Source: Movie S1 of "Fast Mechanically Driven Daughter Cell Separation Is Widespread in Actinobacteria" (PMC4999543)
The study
The authors use time-lapse light microscopy and scanning electron microscopy to compare the last step of cell division, daughter cell separation, across bacteria of different phyla and cell shapes.

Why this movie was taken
It follows up 5-min-interval time-lapse imaging with high-speed imaging of representative separation events. Seven labelled panels show, from top to bottom and left to right, S. aureus and M. caseolyticus (cocci), M. luteus (coccoid) and B. faecium (slightly elongated), C. glutamicum and M. smegmatis (rods), and S. venezuelae (filamentous; the paper studies separation during its sporulation). No mutant or drug treatment is mentioned. Phase contrast, no fluorescent marker: cells are dark on a grey background. Images were taken every 10 ms. The opening section is labelled real time (clock starts at -0.4 sec); a later section is labelled 10 ms/frame (clock reads 40 ms in the last frame). The same panels appear in both, so the clock restarts. Many file frames are repeats. Scale bar 2 µm.

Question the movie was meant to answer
How do the shape and relative position of the daughter cells change at separation in each species, and over what time?

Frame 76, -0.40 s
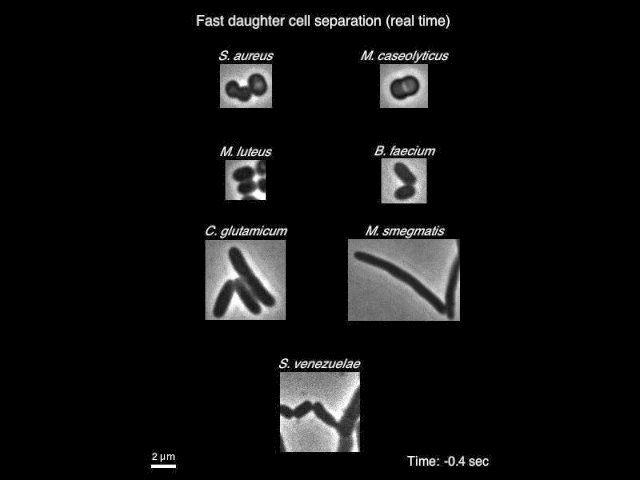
Each panel holds bacteria at the last step of division, when daughters already divided by a septum remain joined by shared wall. In bacteria such as these, FtsZ directs septum synthesis, and the septal wall then becomes the two new poles. The peripheral wall around the septum must also give way. If hydrolases digest it gradually, the daughters should reshape slowly. If turgor stresses a weakened wall until it cracks, they should move abruptly, perhaps swinging about a remaining hinge. Earlier work on *S. aureus* supports such millisecond "popping"; imaging every 10 ms tests how widely it applies.

At -0.4 s, the *M. caseolyticus* daughters are pressed together as a compact doublet, with a paler band between them that probably marks the septal plane. *M. luteus* cells lie closely packed, while the *S. aureus* cells form an angled cluster. *B. faecium* and *C. glutamicum* each include a pair meeting end to end in a V, so those junctions have probably already hinged. The long *M. smegmatis* rod shows no obvious constriction, so any septum inside it is unresolved; its end meets a neighbour at a sharp angle. The *S. venezuelae* compartments, probably maturing spores, form a zigzag chain, bent but still touching at their junctions. A single frame cannot show how quickly any of these angles arose.

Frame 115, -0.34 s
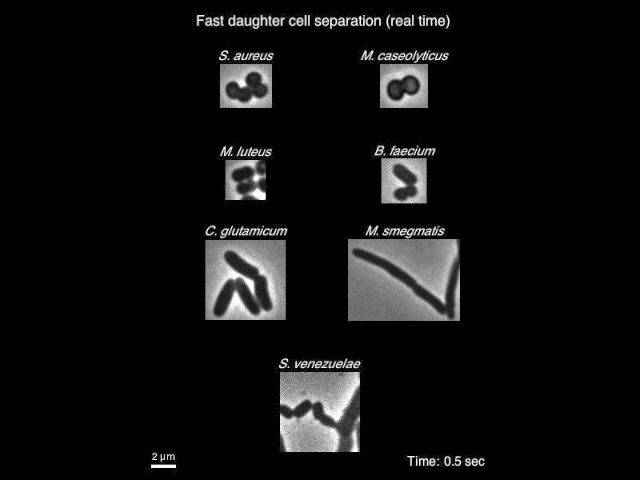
In all seven species, daughters snap apart abruptly. By the movie's own clock nothing changes from -0.4 to 0.0 s, yet by 0.1 s every panel shows a new separation, and only slight settling follows by 0.5 s. The panels were evidently aligned to their events, so the synchrony is editorial.

The large *S. aureus* cell becomes two touching cocci, and the *M. caseolyticus* doublet gains a deep cleft as its facing sides round up. The lower *B. faecium* cell notches and bends. In *M. luteus* both closely packed ovals lengthen slightly, by about 0.1 µm, and a paler gap opens between them. The long *C. glutamicum* rod jackknifes by roughly 50° near its middle, the curved *M. smegmatis* rod straightens with a small notch at a newly visible junction, and the *S. venezuelae* segment next to the thicker hypha folds into two compartments.

Growth or gradual wall digestion alone should not be this sudden. Turgor probably cracks peripheral wall already weakened, perhaps by hydrolases; the bending, with daughters still touching, suggests uneven rupture leaving a hinge. The V-shaped pairs noted earlier were not the junctions that broke here.

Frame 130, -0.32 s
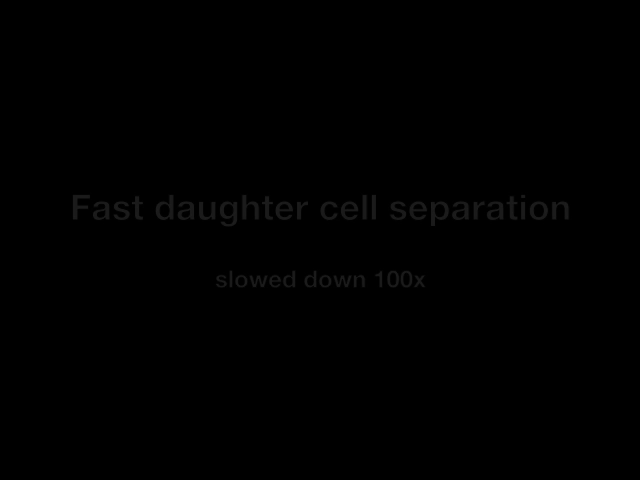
No bacteria are in view here, so this interval adds no evidence about separation. A title card announces that fast daughter cell separation will be shown again, slowed 100-fold, so each 10 ms of cell time should last about a second on screen. The daughters were last seen at 0.5 s, bent or notched at their new junctions but still touching.

The slowed section can test what real time could not: how far the daughters move within one 10 ms step. If the peripheral wall fails as a single running crack, the daughters should go from joined to hinged in one or two steps. If it tears in stages, or hydrolases cut the last links one by one, intermediate angles should appear. Even a one-step jump would only set an upper limit on the duration, and would not show the crack itself.

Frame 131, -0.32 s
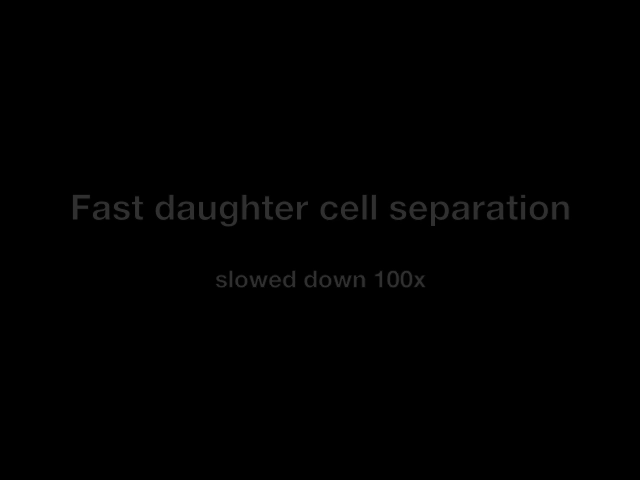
The bacteria are still out of view, so this interval says nothing new about how the daughters part. Only the title card announcing the 100-fold slowed replay has brightened, and its -0.32 s label marks no moment in the cells' division. The evidence stays where the real-time section left it: daughters in all seven species bent or notched abruptly, and turgor-driven cracking of the peripheral wall remains a likely explanation that has not been observed directly.

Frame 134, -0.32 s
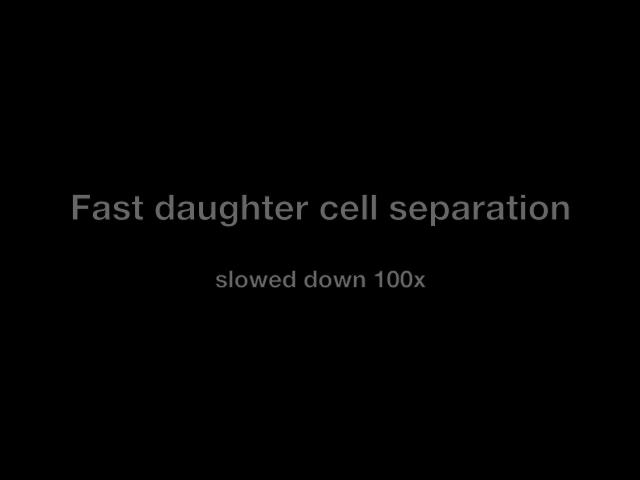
The bacteria remain out of view while the same title card brightens, so this interval shows no further step in daughter separation, and the unchanged -0.32 s label does not time any event in the cells. Whether the daughters reach their bent positions within a single 10 ms step or pass through intermediate angles is still open until the slowed panels return.

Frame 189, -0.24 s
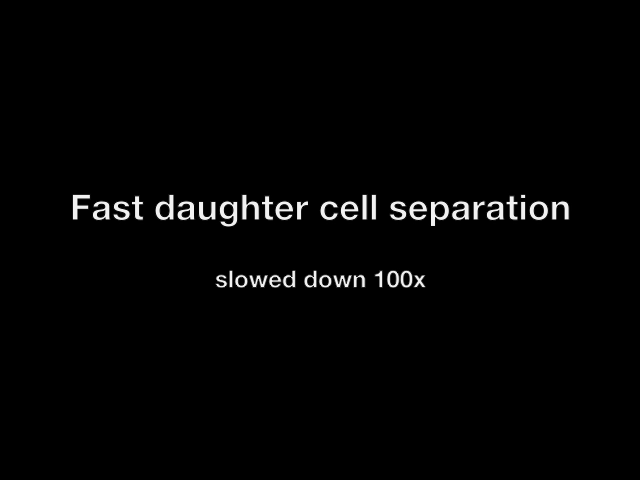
The bacteria are still out of view behind the title card, so nothing about daughter separation can be read from this interval, and the labels from -0.32 to -0.24 s do not represent 80 ms of cell time. The last biological evidence remains the real-time section, where daughters in all seven species ended bent or notched at new junctions while still touching. Whether they got there in a single 10 ms step, as expected if turgor drives a crack through the peripheral wall, or through intermediate angles, as staged tearing or piecemeal hydrolysis would predict, still awaits the slowed panels.

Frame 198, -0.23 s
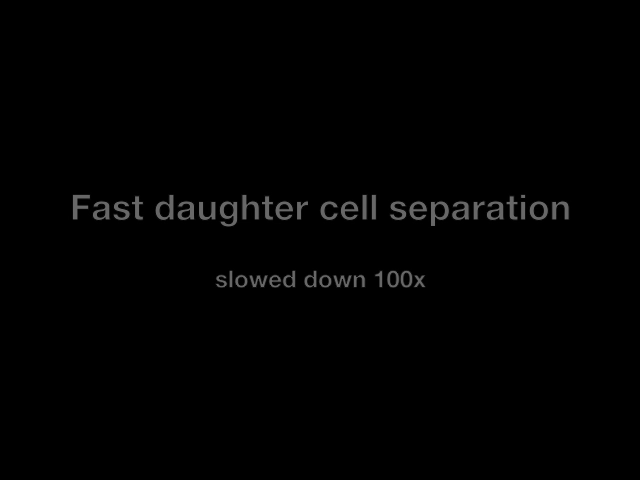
The bacteria are still out of view, and the title card is only fading, so this interval adds nothing about how the daughters separate; the step from -0.24 to -0.23 s is not cell time. The real-time section remains the only evidence: an abrupt bend or notch at a new junction in each of the seven species, with daughters still in contact. That speed fits turgor breaking an already weakened peripheral wall better than gradual digestion alone, but how the daughters move from one 10 ms step to the next has yet to be seen.

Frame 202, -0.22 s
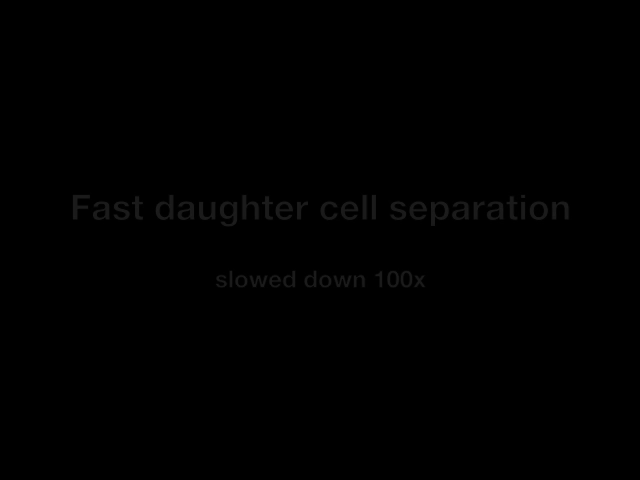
The bacteria are still out of view while the title card fades almost to black, so this interval shows nothing of daughter separation, and the step from -0.23 to -0.22 s is not cell time. What we know about the cells is unchanged: in the real-time section, daughters in all seven species bent or notched abruptly at a new junction and stayed in contact. Turgor breaking a weakened peripheral wall remains the probable cause, but it is an inference from speed and shape. The slowed panels, which should come next, can show whether the daughters pass through intermediate angles between 10 ms steps.

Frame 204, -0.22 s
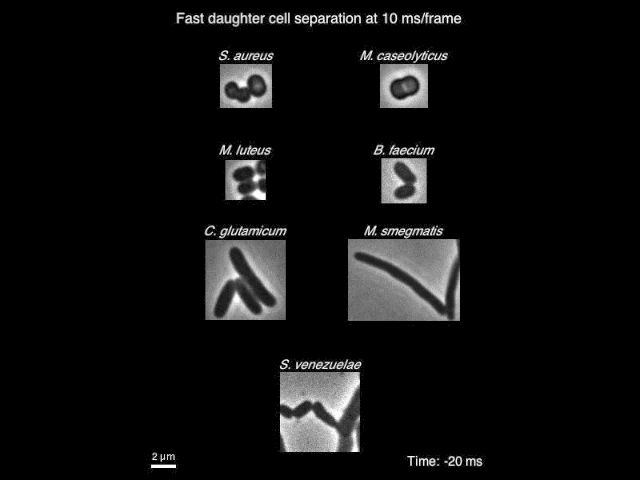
The same seven dividing cells are back, still joined 20 ms before their aligned separation by the panel clock, so this is a replay and not a reversal. The *M. caseolyticus* daughters still share a compact outline with a shallow waist and a paler band across the middle. The large *S. aureus* cell is a smooth oval, about 1.8 by 1.5 µm, with a paler central band that probably marks its septum. The long *C. glutamicum* rod is unbroken, and *M. smegmatis* follows one smooth curve. The *S. venezuelae* segment next to the thick hypha has not yet folded.

None of the junctions that later break shows an obvious bend, so any preparation of the wall must be too small to reshape the cells at this resolution. With a septum complete, turgor should push on it about equally from both sides, holding it flat while the peripheral wall carries the tension. Hydrolases could be thinning that wall unseen. If it then fails, the imbalance would let the new poles bulge and the daughters pivot.

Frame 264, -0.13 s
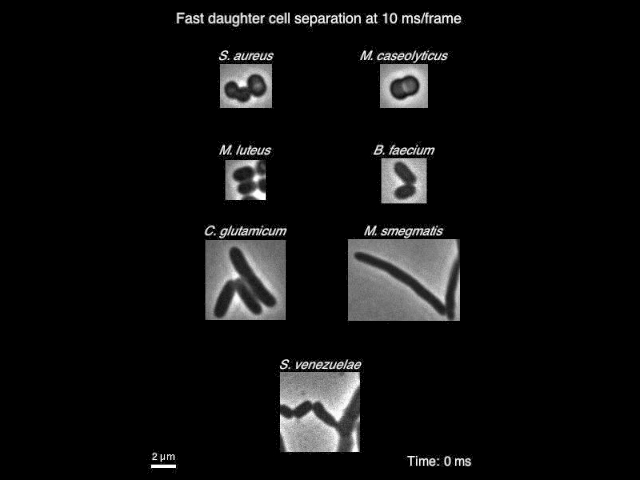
The daughters stay joined in all seven species through two further 10 ms steps, from -20 to 0 ms on the panel clock, with no visible creep toward separation. The *M. caseolyticus* waist does not deepen, the large *S. aureus* cell keeps its oval outline and pale central band, the long *C. glutamicum* rod and the *M. smegmatis* curve keep their lines, and the *S. venezuelae* segment beside the thick hypha remains unfolded.

The real-time section showed these junctions giving way after 0 s, so this stillness so close to the event argues against a slow opening that accelerates into the final movement. The peripheral wall still holds the daughters together against turgor. Hydrolases may be thinning it, or small cracks may already exist, but phase contrast would miss either until the wall yields enough to reshape the cells. Twenty milliseconds is also too short to rule out slow weakening over the preceding minutes.

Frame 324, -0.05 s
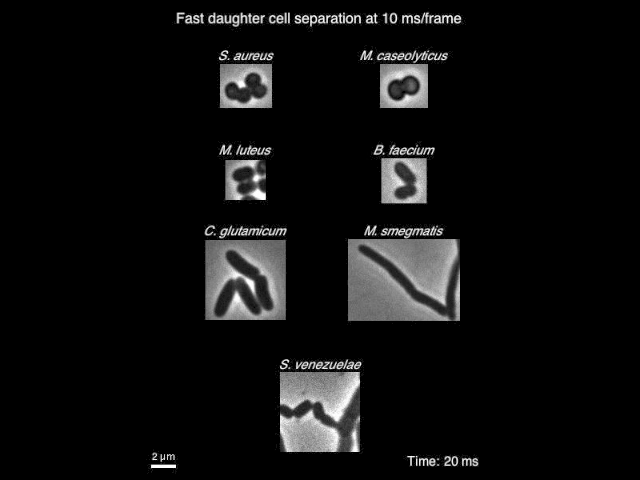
Turgor-driven fracture is now the stronger explanation for most of these cells: after their quiet wait, the daughters jump within a single 10 ms step, then finish over different times. By 10 ms the large *S. aureus* cell is two cocci and its pale band is gone, with little change afterwards. *M. caseolyticus* has its cleft, and *C. glutamicum* makes about four fifths of its bend, the rest arriving by 20 ms. *S. venezuelae* folds by about 16° in the first step and 9° in the second. The lower *B. faecium* cell notches at 10 ms and deepens slightly. *M. luteus* looks unchanged at 10 ms, and only by 20 ms do its two ovals begin to lengthen with a paler gap between them, although the alignment of each clip could be off by a frame.

*M. smegmatis* is caught moving: at 10 ms its free end and its new junction both appear doubled, as two faint positions rather than a broad smear, so the swing probably took only part of the exposure. By 20 ms it is sharp, kinked against its original curve.

Hydrolases cutting links gradually could prepare such breaks, but would not by themselves snap the daughters over. Probably the peripheral wall cracks from one side, turgor rounds out the new poles, and uncut wall opposite acts as a hinge; *S. aureus* daughters are known to stay hinged after popping in under 2 ms (PMC7427965). The crack itself remains unresolved.

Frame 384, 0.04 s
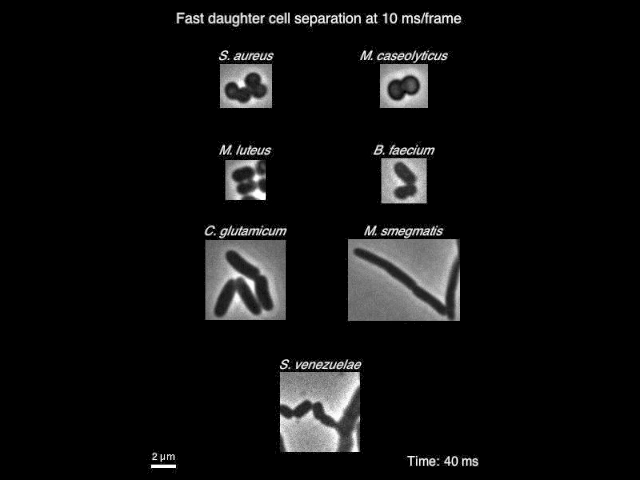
Three species are still moving from 20 to 40 ms, while *S. aureus*, *M. caseolyticus*, *C. glutamicum* and *S. venezuelae* nearly hold their positions. In *M. smegmatis* the kink largely straightens, mostly by 30 ms. The long daughter's free end swings back by roughly half a micrometre, the short daughter steepens, and a small notch remains where they meet, so its 20 ms kink was transient.

Inertia cannot carry a cell this small past its resting position, so the return swing is probably elastic relaxation: the fracture releases strain in the curved rods, and remaining wall or the neighbour at the far end steers them against drag. Longer daughters should meet more drag, which may slow settling.

The *M. luteus* ovals keep lengthening, their free ends having moved about 75 nm by 40 ms compared with about 40 nm at 20 ms, and the gap between them brightens. Both ends shift together, so they probably belong to a tetrad splitting along one plane. The *B. faecium* notch also deepens, from about 70 to 100 nm. These speeds far exceed growth, so turgor probably still drives the opening, but remaining wall may be yielding or tearing in stages, or packed neighbours may slow it. Hydrolases acting on the last links cannot be excluded.

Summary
These bacteria finish dividing abruptly, probably by a mechanical break. After the septum closes, shared peripheral wall still holds the daughters together. Hydrolases or small cracks probably weaken it unseen, until turgor breaks what remains.

In the real-time section, all seven species stayed joined from -0.4 to 0 s and had bent, notched or split by 0.1 s. The slowed replay shows the same events. The daughters held still from -20 to 0 ms. By 10 ms *S. aureus* had become two cocci, *M. caseolyticus* had a cleft and *C. glutamicum* had made most of its bend. *S. venezuelae* took two steps to fold. *B. faecium* notched by 10 ms but kept deepening to 40 ms. *M. luteus* showed nothing at 10 ms and opened gradually from 20 to 40 ms. *M. smegmatis* jumped within the 10 ms exposure, then swung partly back by 30 to 40 ms.

Daughters remained touching, so an unbroken patch of wall probably acted as a hinge, as reported for *S. aureus* (PMC7427965). Neither crack nor hinge was resolved, so fracture is inferred from speed and shape.

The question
The movie answers this clearly for most of these events and partly overall. The -20 and 40 ms frames show the change: cocci round up at their facing sides and tilt apart, *B. faecium* notches and bends, and *C. glutamicum* and *S. venezuelae* pivot into angled pairs, *C. glutamicum* by about 50°. *M. luteus* changes least: its paired ovals lengthen by under 0.1 µm while a gap opens between them. Timing differs. *S. aureus* is essentially finished within one 10 ms step, an upper limit; *M. caseolyticus*, *C. glutamicum* and *S. venezuelae* need about two; *B. faecium* and *M. luteus* open over at least 30 to 40 ms. *M. smegmatis* kinks by 20 ms and largely straightens by 40 ms with a notch left. With one event per species, the movie cannot show how often fast separation occurs or how much it varies.

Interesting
*M. smegmatis* overshoots and returns: it kinks about 15° against its original curve, then ends almost straight. Separation may release stored bending strain against drag. I am confident of the motion, less of the cause. Faster imaging of many cells, varying daughter length and medium viscosity, would test it.

The *M. smegmatis* junction breaks off-centre, leaving daughters of roughly 5.6 and 3.1 µm. Unequal division is known in *M. smegmatis* (PMC3989709), and the longer daughter may simply swing more freely. I am fairly sure of the inequality, though the short daughter's far end abuts a neighbour. Membrane or wall dyes would mark the septum and both ends, and measurements across many cells would relate length to swing.

*M. luteus* and *B. faecium* open in stages while *S. aureus* jumps. The wall may tear progressively in the slower cells, or packed neighbours may resist. I am fairly sure of the gradual opening, but clip alignment could shift its start by a frame. Sub-millisecond imaging of isolated cells would separate these.

Existing angled junctions in *B. faecium*, *C. glutamicum* and *S. venezuelae* stay in contact while a neighbouring junction breaks. Links may outlast the first fracture, and each junction may fail independently. I am confident of the contact, but adhesion or confinement could explain it. Gentle flow, scanning electron microscopy of these junctions, and hydrolase mutants would distinguish these.

